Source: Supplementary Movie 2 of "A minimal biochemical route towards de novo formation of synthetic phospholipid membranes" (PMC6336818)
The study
The authors work in a cell-free system with FadD10, a soluble enzyme from Mycobacterium tuberculosis that uses ATP and Mg2+ to turn fatty acids into reactive fatty acyl adenylates. They test whether these can be combined with amine-functionalized lysolipids (single-chain lipids) to make phospholipids, and what happens to vesicles and enzyme when precursors are supplied.

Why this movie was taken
To follow the enzyme in pre-formed vesicles. Unilamellar DOPC vesicles (no living cells) enclose purified FadD10 labelled with Alexa Fluor 488, together with ATP. Dodecanoic acid and an amine-functionalized lysolipid are slowly supplied from outside. Green reports the labelled enzyme; no separate membrane colour is apparent in the frames supplied. Single panel, time-lapse fluorescence, frames 30 s apart for about 30 min. The printed clock runs from 00:00 to 00:29, read here as hours:minutes. Scale bar 5 µm.

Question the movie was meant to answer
How is the labelled enzyme distributed in the vesicles, and does this distribution change over time while precursors are supplied?

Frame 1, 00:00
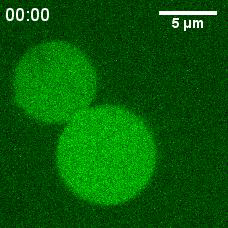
Two DOPC vesicles, about 7 and 8.5 µm across and touching at one side, act here as cell-sized compartments that hold labelled FadD10 and ATP behind a bilayer the protein should not cross. FadD10 is a soluble enzyme: it spends ATP, with Mg2+, to join a fatty acid to AMP. The resulting adenylate keeps an activated acyl group that the amine of the lysolipid can attack, releasing AMP and giving a two-chain, amide-linked phospholipid. Dodecanoic acid can probably flip across the bilayer to reach the enclosed enzyme. The lysolipid can insert into the membrane, probably at first in the outer leaflet, since lysophosphatidylcholines do not flip over for hours (PMC10598287). The experiment asks whether the enzyme stays dissolved in the lumen or changes place as precursors arrive, for example by binding the membrane.

At the start the enzyme is dissolved throughout both lumens: Alexa 488 signal fills each vesicle with no bright rim and no clumps, so there is no sign of a large membrane-bound pool. Only a small pocket near the smaller vesicle's far edge is dimmer; it could be an enclosed body that excludes enzyme, or optical shading. The sharp drop to a dim exterior shows that both membranes are retaining protein. The larger vesicle is about a third brighter, probably because it captured more enzyme when it formed, although a different focal height could contribute.

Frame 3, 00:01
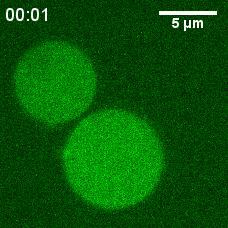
FadD10 remains dissolved in both lumens: the Alexa 488 signal is still even from centre to edge, with no continuous rim, so in this first minute precursor supply has not moved a detectable share of the enzyme to the membrane. A soluble protein of this size should diffuse across such a lumen in about a second, so a strong new binding site on the bilayer should show up quickly as a rim. Either little product or substrate has reached the membrane yet, or it does not hold FadD10 strongly; this interval cannot separate the two.

The larger vesicle drifts away and a dark gap opens, showing that the pair were only touching, neither fused nor firmly adhering. Both keep their size and their difference in brightness, so neither has visibly leaked or grown. Small bumps at the edges differ in place from frame to frame, and may be tiny attached vesicles or membrane buds rather than enzyme gathering.

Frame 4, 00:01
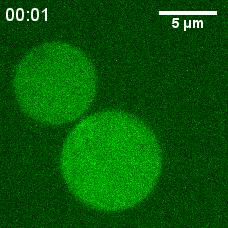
FadD10 stays dissolved in both lumens over these 30 s. The Alexa 488 signal is still even from centre to edge, and the slightly brighter patches just inside the larger vesicle's edge form no continuous rim and are hardly stronger than the noise. Any enzyme that has bound the membrane is therefore too small a share to see against the lumenal pool. This does not mean the enzyme is idle: it could be making dodecanoyl adenylate in solution, and this label reports only where the protein is, not its turnover.

The bump on the smaller vesicle and the bright spot on the larger one's flank are no longer visible. Such short-lived features fit small vesicles or buds moving through the focal plane better than stable enzyme clusters. The larger vesicle drifts slightly back toward its neighbour and the gap narrows, as expected for free vesicles jostling in solution. Neither vesicle visibly changes in size or loses protein.

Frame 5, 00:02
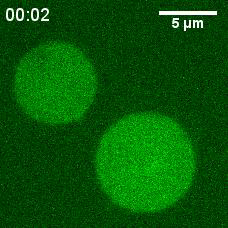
FadD10 is still dissolved in both lumens. Even with the vesicles now well apart, the Alexa 488 signal runs evenly up to each edge, with no rim and no persistent clump. The slightly brighter patches in the larger vesicle have moved away from its edge, so the earlier ones were probably noise rather than the start of membrane binding. Any adenylate or phospholipid made so far has not recruited a visible share of the enzyme.

The larger vesicle moves about 3 µm and the gap widens to roughly 2.5 µm, with no tether visible in this channel, which strengthens the case that the pair never adhered. Thermal motion alone could carry a free vesicle this far in 30 s, though weak flow could contribute. The smaller one hardly moves, perhaps because it rests against the chamber surface. Both keep their diameter and relative brightness, so neither growth nor protein leakage is detectable.

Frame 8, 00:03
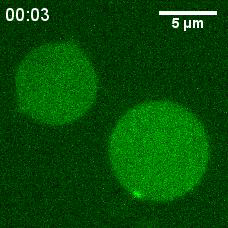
Most FadD10 is still dissolved, filling both lumens evenly with no continuous rim, but a compact pool of labelled enzyme now sits at the larger vesicle's membrane. This bright spot appears at the vesicle's edge and lasts at least 30 s while shifting roughly 2.5 µm along it, so it is not noise. Vesicle rotation or sliding within the fluid bilayer could carry it. It is probably a small enzyme-filled vesicle or bud attached to the membrane, or an enzyme aggregate; recruitment by new lipid seems less likely, because that should also label the rest of the bilayer. The similar spot seen near 00:01 may have been this same object leaving focus, so I dismissed a stable cluster too readily.

Both lumens dim by about 15%, and in the last 30 s the exterior dims with them. Bleaching may account for the slow part, but leaked enzyme should not darken the surroundings, so the shared drop points to illumination, detection or focus. Vesicle sizes hold steady. Faint bumps on the smaller vesicle's outline may be attached membrane.

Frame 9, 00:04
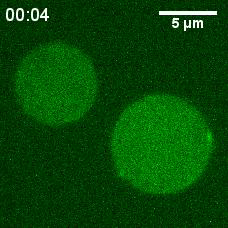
Nearly all the FadD10 remains dissolved, with both lumens still evenly filled and no continuous rim, while small enzyme-rich spots now mark two places on the larger vesicle's membrane. A weak one lies about 2 µm along the edge from the earlier bright spot, and a brighter one sits on the far flank, facing away from the neighbour. Brownian rotation of a vesicle this size is roughly 20° in 30 s, enough to explain the short shift but not a move of about 125°. The far spot is therefore probably a second attached vesicle, bud or enzyme aggregate that has come into focus, and the first may have partly left the plane; identity cannot be settled from two frames.

Two patches with bare membrane between them still argue against uniform recruitment by new lipid. The smaller vesicle's bumps are gone, so they were not lasting deformations. Neither vesicle grows measurably. Both lumens dim by the same share, about 11%, so neither vesicle is selectively losing protein.

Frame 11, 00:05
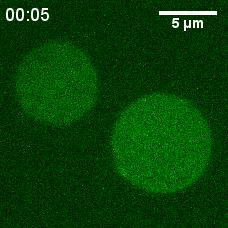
FadD10 stays dissolved in both vesicles about five minutes into precursor supply, and the enzyme-rich spots at the larger vesicle's membrane have not grown or spread. Both spots fade from view within about 30 s, leaving only a faint brighter stretch near the weaker one, barely above noise. A 20° rotation would carry a spot on this vesicle roughly 1.5 µm, enough to move it out of a thin optical section, so passage through the focal plane is the likeliest explanation; detachment or dispersal is also possible. Stable sites that keep collecting enzyme as product builds up now look less likely.

Both lumens lose about a fifth of their signal within one minute, much faster than over the first three minutes, and the exterior darkens too rather than brightening. That fits a change in illumination, detection or focus better than photobleaching or enzyme escaping, although leaked protein would be heavily diluted outside. The vesicles hardly move and keep their diameters, so any lipid added so far has not produced measurable growth.

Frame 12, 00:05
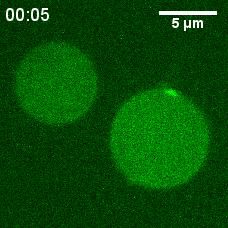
FadD10 is still mostly dissolved in both lumens, but a dense local pool has returned at the larger vesicle's membrane. It is a patch about 1 µm long, flattened along the bilayer and clearly brighter than the lumen, with a faint dome bulging outside beside it. A small bud holding lumenal fluid should look no brighter than the lumen, so the enzyme here is probably concentrated, either as an aggregate or bound to a small lipid-rich or folded membrane structure. That weakens my earlier idea of a simple enzyme-filled bud. Appearance within 30 s fits rotation of an existing patch into focus better than new assembly, though one frame cannot exclude the latter. The rest of the membrane has no rim, so there is still no general recruitment by new lipid.

Both lumens and the exterior brighten together. Photobleaching would not reverse, so the earlier dimming was probably largely a focus or illumination change. Neither vesicle measurably grows.

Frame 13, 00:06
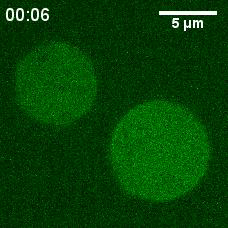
FadD10 is still mostly dissolved in both lumens at about six minutes, and the dense pool at the larger vesicle's membrane has gone from view within 30 s. The vesicle has moved about 1 µm, so it probably also turned and carried the patch out of the optical section. An aggregate or folded membrane dispersing completely this fast seems less likely, and the lumen does not brighten as it might if much enzyme had been released.

Both vesicles have slightly stronger Alexa 488 signal along short stretches of their edges: the flank of the larger one, and a thin, broken line on the smaller one. This could be a first small share of enzyme binding the bilayer as lipid product arrives, but it is close to the noise and needs to persist to count.

Both lumens and the exterior dim together again, which points to focus or illumination rather than leakage. Neither vesicle changes diameter, so there is no measurable growth.

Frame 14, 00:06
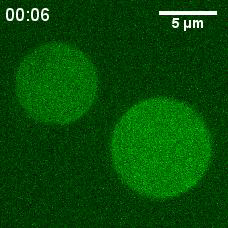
FadD10 is still mostly dissolved in both lumens, but a very small share may already be gathering at the larger vesicle's membrane. No continuous rim is visible, only a weak brighter stretch on the side facing away from the neighbour. Averaged round the whole circumference, however, the zone just inside the edge now holds about 95% of the lumen's signal, against about 86% at two to three minutes. The smaller vesicle's value has barely moved, near 88%, and the thin, broken line on its edge is gone. A change in illumination would have altered both vesicles alike, so weak binding is plausible in the larger one, although a difference in focal height could produce a contrast this slight.

The dense membrane pool has not come back, which fits a patch still turned out of the optical section but does not rule out its loss. Both lumens and the exterior brighten together, so illumination or detection probably changed rather than the amount of enzyme. Both vesicles keep their size within the uncertainty of their edges, and the larger one drifts only about 0.3 µm.

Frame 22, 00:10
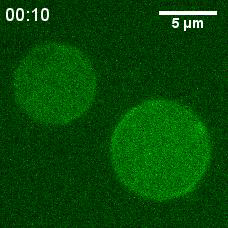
Most FadD10 is still in solution, but a small share is probably coating the larger vesicle's membrane. The slight edge excess has strengthened: averaged round the circumference, the edge overtakes the lumen at about 00:09. By 00:10 Alexa 488 signal forms a faint, thin line along the side facing the neighbour and along the opposite side, while the lumen between them is dimmer. That is what weak membrane binding would look like as lipid product or precursor arrives, but the line is still incomplete. The smaller vesicle shows no clear rim.

The dense enzyme pools were not lost: spots return repeatedly at different places on the larger vesicle's edge, one very bright near 00:10, and a weaker patch now sits far around the membrane from it. I relied too heavily on rotation earlier; a small patch diffusing in fluid DOPC could travel several micrometres in 30 s, so one or a few mobile aggregates or membrane-bound clusters could explain them all.

Both lumens have lost about a fifth of their signal while the exterior stayed level, probably partly by bleaching, and neither vesicle measurably grows.

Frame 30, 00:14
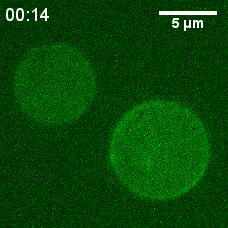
FadD10 is beginning to bind the larger vesicle's membrane while most of it stays dissolved. The faint edge signal seen at 00:10 has persisted and now follows much of the circumference, though it is still broken, and the lumen inside it is dimmer. Over these four minutes the lumen loses about 17% of its signal but the edge clearly less. Bleaching alone should dim both together, so the growing contrast favours a modest shift of enzyme onto the bilayer, perhaps because newly made phospholipid or bound substrate gives it something to hold. The slow onset fits gradual precursor supply better than enzyme sticking to DOPC itself; a related enzyme, FadD13, hardly binds plain phosphatidylcholine (PMC8253482). The smaller vesicle also dims but has only a hint of a rim, so binding there is unproven.

Dense enzyme clusters reappear on the larger vesicle: at the far lower flank at 00:11, then weakly on the far upper flank together with a faint bump below the neighbour, then at the base at 00:12, and finally below the neighbour again. The two separate sites at 00:11 make more than one cluster likely. A faint streak inside the lumen may be a cluster or internal membrane. Neither vesicle measurably grows.

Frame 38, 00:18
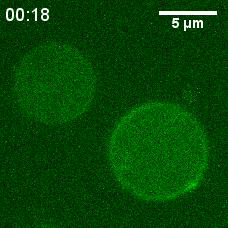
FadD10 now coats most of the larger vesicle's membrane, while much of it is still dissolved in the lumen. The rim persists through the interval and is nearly continuous. The lumen loses nearly a fifth of its signal while the rim barely dims, which strengthens the case for a gradual shift of enzyme onto the bilayer. New phospholipid, bound substrate or product could provide the binding sites; the label cannot say which. The smaller vesicle dims without a clear rim, perhaps because it holds less enzyme or has made less lipid.

Dense enzyme patches keep returning on the larger vesicle: beside the neighbour, then twice near the top, flattened 1 to 2 µm along the membrane, and finally on the far lower flank. A weaker signal on that flank coincided with the patch beside the neighbour, so at least two clusters are again likely. Weaker patches also form on the smaller vesicle, at its far edge at 00:15 and on its lower edge at 00:16. Labelled material projects just outside the larger vesicle's patches at 00:15 and 00:16, and may be small vesicles or buds. Neither vesicle measurably grows.

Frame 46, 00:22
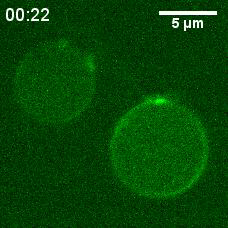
FadD10 keeps shifting onto the larger vesicle's membrane: the rim stays visible throughout and ends sharper against a slightly dimmer lumen, although much enzyme is still dissolved. The smaller vesicle now seems to follow, with a faint, broken rim in place of its earlier even fill, so binding is probably only weaker or later there. A vesicle about 2.5 µm across that passes briefly nearby also has a bright rim, showing that membrane enrichment is not peculiar to one vesicle. Newly made phospholipid remains a plausible cause, but bound precursor would look similar.

Dense enzyme clusters now appear on the smaller vesicle too, at changing places along its edge and finally at two sites together. The larger one briefly carries three, and ends with a bright patch flattened along its top. A faint curved strand, about 3 µm long, rises outside near its top cluster at 00:21; it may be a membrane tubule, which would make some clusters enzyme bound to folded or tubular membrane. Extra lipid could be stored there, since neither vesicle's diameter measurably grows.

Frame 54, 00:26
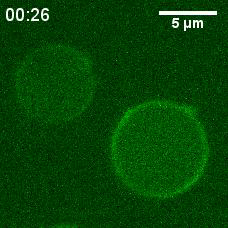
FadD10 now holds a persistent rim on the larger vesicle: it stays nearly continuous throughout these four minutes, even when no dense cluster is in view, so the coating does not depend on the clusters. The rim keeps its strength while the lumen loses nearly another fifth of its signal, so enzyme is probably still moving onto the bilayer. A dissolved pool remains, so binding is partial and slow, probably a balance between free and bound enzyme that tips as lipid or precursor accumulates. The smaller vesicle's rim is faint and patchy but now outshines the lumen over most of its circumference, so it too probably binds enzyme, more weakly.

Dense enzyme clusters still appear and vanish between frames: from the top to the flank, then the base, and later two on opposite upper flanks, which fade together. At least two clusters therefore remain, probably moving in and out of focus. The flank cluster at 00:23 projects about 1 µm outside the rim; because the enzyme was enclosed, this favours a bud or folded membrane over an aggregate floating in the lumen. Neither vesicle's diameter measurably grows.

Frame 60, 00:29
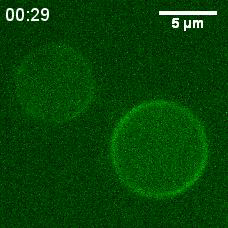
FadD10 ends the movie split between two places in the larger vesicle: a continuous coat on the membrane, about twice as bright as the lumen, and a dissolved pool still filling that lumen. The rim keeps its strength over these three minutes while the lumen still fades, so their contrast is still growing and binding has not clearly levelled off. At the start the enzyme was evenly dissolved, so the overall change is a slow, partial move to the bilayer as precursors were supplied. New phospholipid may provide the binding sites, but bound precursor, or slow adsorption without any synthesis, would look the same here. The smaller vesicle is dim, with a faint, patchy rim that averages about 1.4 times its lumen, so it ends with the same arrangement in weaker form.

Dense clusters show on the smaller vesicle alone at 00:27, then on both vesicles at 00:29 (a flattened patch about 1 µm long at the larger one's base), and leave both by the next frame. Clusters on one vesicle at a time fit separate objects moving in and out of the plane; a small focus shift could still explain the joint loss at 00:29. Neither vesicle's diameter measurably grows, though added lipid could be hidden in folds or buds.

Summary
DOPC vesicles enclose dissolved FadD10 and ATP. Supplied dodecanoic acid should let the enzyme make dodecanoyl adenylate, which can acylate the lysolipid's amine to form a phospholipid. The label reports where FadD10 is, not the reaction itself.

At 00:00 FadD10 filled both lumens without a rim. In the larger vesicle a very slight edge excess can be measured by about 00:06; the edge overtakes the lumen at about 00:09, is nearly continuous by 00:18 and is about twice as bright as the lumen at 00:29, with no clear plateau. The smaller vesicle dimmed a little more and gained a weaker, patchy rim, measurable from about 00:14 and averaging about 1.4 times its lumen at the end. Dense enzyme clusters came and went at the larger vesicle's membrane from 00:03 onward, and later on the smaller one too.

Soluble protein crosses such a lumen in about a second, so diffusion did not set this pace. More probably, binding sites built up slowly as lipid formed or precursor accumulated, and dissolved enzyme shifted partly onto them. Neither vesicle measurably grew. In the paper's growth movie (Supplementary Movie 3), protrusions become obvious only by about an hour and enlarge over many hours, so 30 minutes is probably too short to judge growth.

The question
The movie shows clearly that the distribution changes in the larger vesicle: labelled FadD10 starts dissolved, begins to mark the membrane between about 00:06 and 00:10, and ends as a continuous coat around a remaining lumenal pool. Bleaching or overall dimming alone would not make the edge brighter than the lumen. The smaller vesicle changes the same way, later and more weakly.

The cause is answered only partly. Timing fits recruitment by newly made phospholipid, but bound fatty acid or lysolipid, or slow adsorption without synthesis, would look the same. A related enzyme, FadD13, hardly binds plain phosphatidylcholine liposomes, and adding palmitic acid more than doubles its binding to bacterial-lipid liposomes (PMC8253482), so the fatty acid itself is a serious candidate. Vesicles lacking ATP, lysolipid or all precursors would separate these.

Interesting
1. The lumens lose far more signal than the membranes gain. The larger lumen loses about three quarters of its signal, the smaller about four fifths. Counting only from about 00:07, after the early brightness jumps, the rim accounts for roughly a third of the loss in the larger vesicle and an eighth in the smaller. The vesicle with the weaker rim thus loses the larger share, so most of the loss is probably bleaching, leakage or quenching; I am confident of the mismatch, not its cause. Test with sparse imaging, an inert enclosed dye and calibrated intensities.

2. Enzyme clusters appear before the visible rim and sometimes project outside it. They could be aggregates, or enzyme on buds or folds. Lysophosphatidylcholines stay in the outer leaflet for hours and make vesicles bud at about 2 mol% (PMC10598287), so lysolipid alone might produce buds before any phospholipid forms. The clusters are certain, their identity is not. Test with a membrane dye, z-stacks, and lysolipid without fatty acid.

3. The initially brighter vesicle develops the clearer coat. It began about a third brighter but ends with roughly three to four times the rim excess, so the coat does not simply follow starting concentration. More enzyme might make more lipid, or the vesicles might differ in size, focus or lipid supply; with two main vesicles this is a guess. Test many vesicles, plotting rim-to-lumen ratio against starting enzyme and size, with catalytically inactive FadD10 for comparison.

